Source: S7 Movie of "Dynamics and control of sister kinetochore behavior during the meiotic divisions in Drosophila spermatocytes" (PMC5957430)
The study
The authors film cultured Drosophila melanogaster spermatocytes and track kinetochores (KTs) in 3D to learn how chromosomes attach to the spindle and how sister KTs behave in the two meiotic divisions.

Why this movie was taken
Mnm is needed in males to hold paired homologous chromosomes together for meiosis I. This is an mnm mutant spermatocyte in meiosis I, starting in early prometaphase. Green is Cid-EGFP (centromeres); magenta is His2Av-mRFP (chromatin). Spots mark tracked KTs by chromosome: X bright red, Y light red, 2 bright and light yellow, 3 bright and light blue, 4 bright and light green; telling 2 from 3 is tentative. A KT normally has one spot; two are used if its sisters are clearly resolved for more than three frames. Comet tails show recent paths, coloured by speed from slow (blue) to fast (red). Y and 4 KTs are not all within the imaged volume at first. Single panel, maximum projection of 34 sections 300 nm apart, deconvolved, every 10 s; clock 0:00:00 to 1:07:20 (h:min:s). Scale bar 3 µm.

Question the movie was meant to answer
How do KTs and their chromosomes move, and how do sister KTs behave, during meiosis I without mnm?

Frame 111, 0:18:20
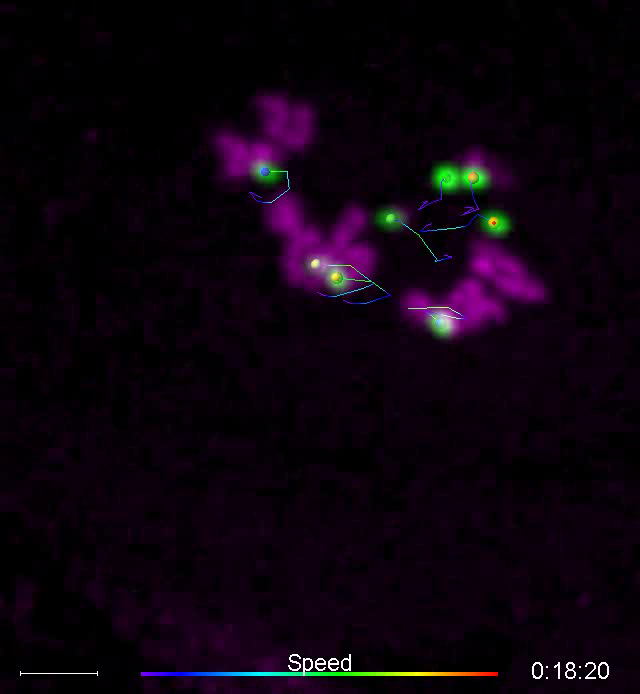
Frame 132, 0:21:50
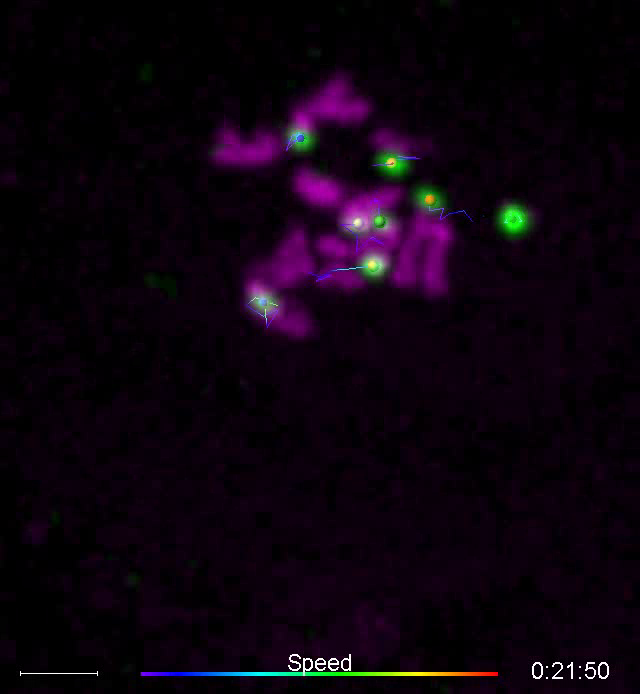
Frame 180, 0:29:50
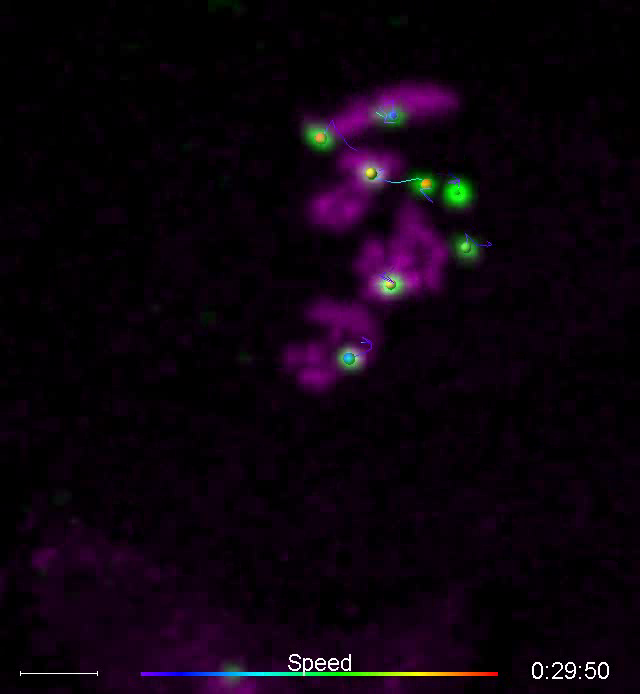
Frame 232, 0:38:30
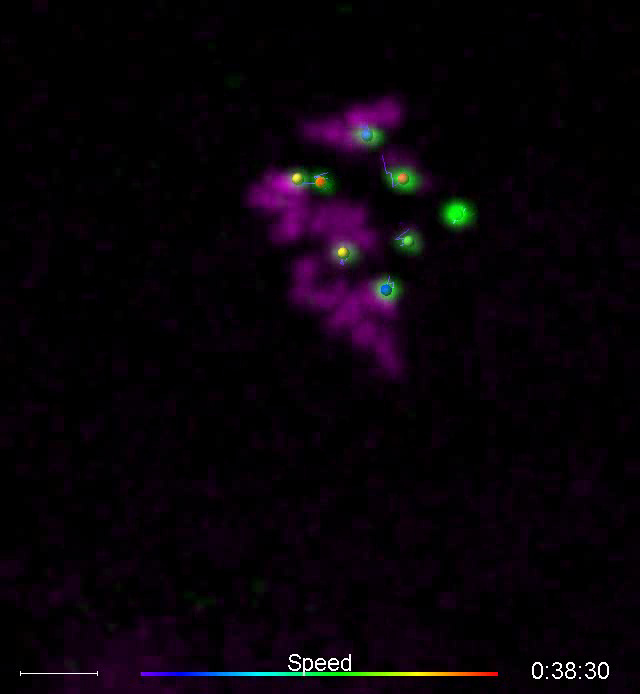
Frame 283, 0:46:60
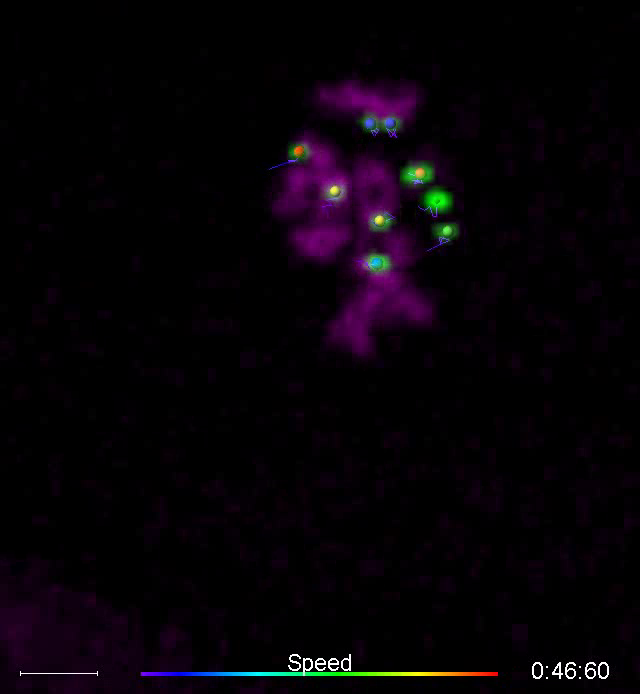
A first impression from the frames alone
Univalents gather in a central band well before any sister pair resolves. Seen: the kinetochores' axial spread narrows between about 0:22 and 0:30 and long runs stop, yet the first sister pair is tracked as two only at 0:44:10. Known: mnm univalents are reported mostly near the poles, and a co-oriented sister unit held by one pole should not centre. Inference: fused sister units may already hold microtubules from both poles (merotelic attachment), or forces on the arms may centre them, with visible splitting following later.

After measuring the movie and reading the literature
Unpaired chromosomes centre before sisters clearly split
In one fly sperm-precursor cell lacking homolog pairing, about two thirds to four fifths of kinetochore spots settle in the middle of the spindle some 14-18 minutes before the first sister pair is marked as two; the authors already describe this and propose attachment to both poles, and the marked delay is partly a marking rule because that first pair already looks stretched earlier.

Two things this report needs cannot be tested here: where kinetochores lie in depth, and which poles their microtubules reach. There is one mnm cell. One test came out against an early-stretch reading: pooled foci are no longer along the spindle when the band forms than before it.

When homologs are not held together, each chromosome enters meiosis I alone, with two sister kinetochores that should act as one unit facing one pole. Such a unit is expected to wander or move to a pole. In this cell about two thirds to four fifths of foci settle in a band. Their spread along the direction of fast runs falls from 3.06 um (frames 120-140) to 1.83 um (165-180), and does so with the axis tilted by +10 or -5 degrees. Chromatin narrows too and fast steps become rarer. The brightest focus stays outside until about frame 231.

The gap before sisters resolve is softer. The first pair receives two spots between frames 262 and 266, but that focus looks stretched at frames 182, 222 and 246-254, and compact at 200, 212, 232 and 240. Its length-to-width ratio then rises from 1.59 to 2.83. Of nine track pieces, four become clearly stretched and five do not. Strong elongation across foci is 26% in prometaphase, 12-13% as the band forms and 29-39% later. The early values probably reflect motion and comet tails. The later rise is not seen in normal metaphase, 0-3%, though part of it comes from a thinner short axis.

Late stretching suggests pull from both poles on sisters that are still joined. This is inferred. Units that stay round could be merotelic or centred by forces on arms; chromosomes also reach the centre without Spc105. The tef movie looks similar by eye, but pooled shape there is unclear.

The source paper says this already. Movement subsides after about 25 minutes with many univalents at the equator. It counts equatorial splitting (30%), equatorial unsplit (38%) and polar (32%) univalents, plots sister distance, proposes bi-orientation and merotelic attachment, and raises kinetochore-independent congression. The 'known' polar position matches a later summary, not these counts. Plant univalents are also described on the plate with fused centromeres.

What is left is one focus that stretches as the band forms. Raw stacks with tubulin would be needed.

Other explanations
1. Kinetochore-independent centring (arms, microtubule bundles): about 0.25 as main cause. For: chromosomes reach the central region after Spc105 depletion (Fig 3A, H) and the authors warn equatorial univalents need not be bi-oriented. Against: late axial stretching, and centring that ends kinetochore-led runs.
2. Projection or axis rotation: about 0.05. For: depth is lost. Against: narrowing survives axis turns.
3. The long delay is inflated by the marking rule (two spots only if resolved for more than three frames): about 0.8, compatible with the main explanation. For: a check. Against: one focus only, and its early stretch is intermittent.
4. Early elongation is motion, comet-tail or overlay effect: about 0.6 for pooled foci, 0.25 for the top focus, which shows an off-centre green half with no tail over it. For: equal or higher elongation before the band; S5 with overlaid spots gives ratios of 1.4-1.8.
5. Bleaching or scaling: about 0.1 for the late rise. For: short-axis width of pooled foci shrinks from 159 to 129-144 nm after frame 255 while the long axis does not grow (207 to 184-207), so some of the pooled ratio rise is a thinner short axis. Against: in the top focus the axial width grows 246 to 370 nm.

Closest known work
PMC5957430 (source; opened): same movie, same observation and same inference, with class counts; only the band-to-stretch interval is not given.
PMC8840579 (opened by passages): in wheat-rye hybrids univalents reach the metaphase I plate with fused sister centromeres, sister separation being seen only on the plate; it says bipolar attachment of fused sister centromeres places univalents there, and doubts that this explains the restitution cells. Same order of events; plant, no tracking.
PMC6538143 (opened by passages): says most mnm univalents end preferentially near the poles, citing the source; likely the first reader's 'known', at odds with the source's 68% equatorial.
PMC4847790 (opened by passages): mnm/snm univalents lagging in the division plane; no stretch timing in what was read.
PMC3898714 (abstract opening only): oocytes, different question.
Left as new: at most one focus stretched intermittently at band formation.

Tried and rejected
Green-focus counts as a measure of splitting: tails and spots add false peaks. Agreement of elongation axis and run axis as evidence for two-pole pull: dropped, because it is present before the band. Pooled elongation as proof of early stretching: came out against. Nearest-neighbour tracks lose identity at crossings (top track near frame 200). Absolute spread in S3 and S5 was not used as a control: bivalents have kinetochores facing opposite poles in S3, and the S5 axis is unknown.

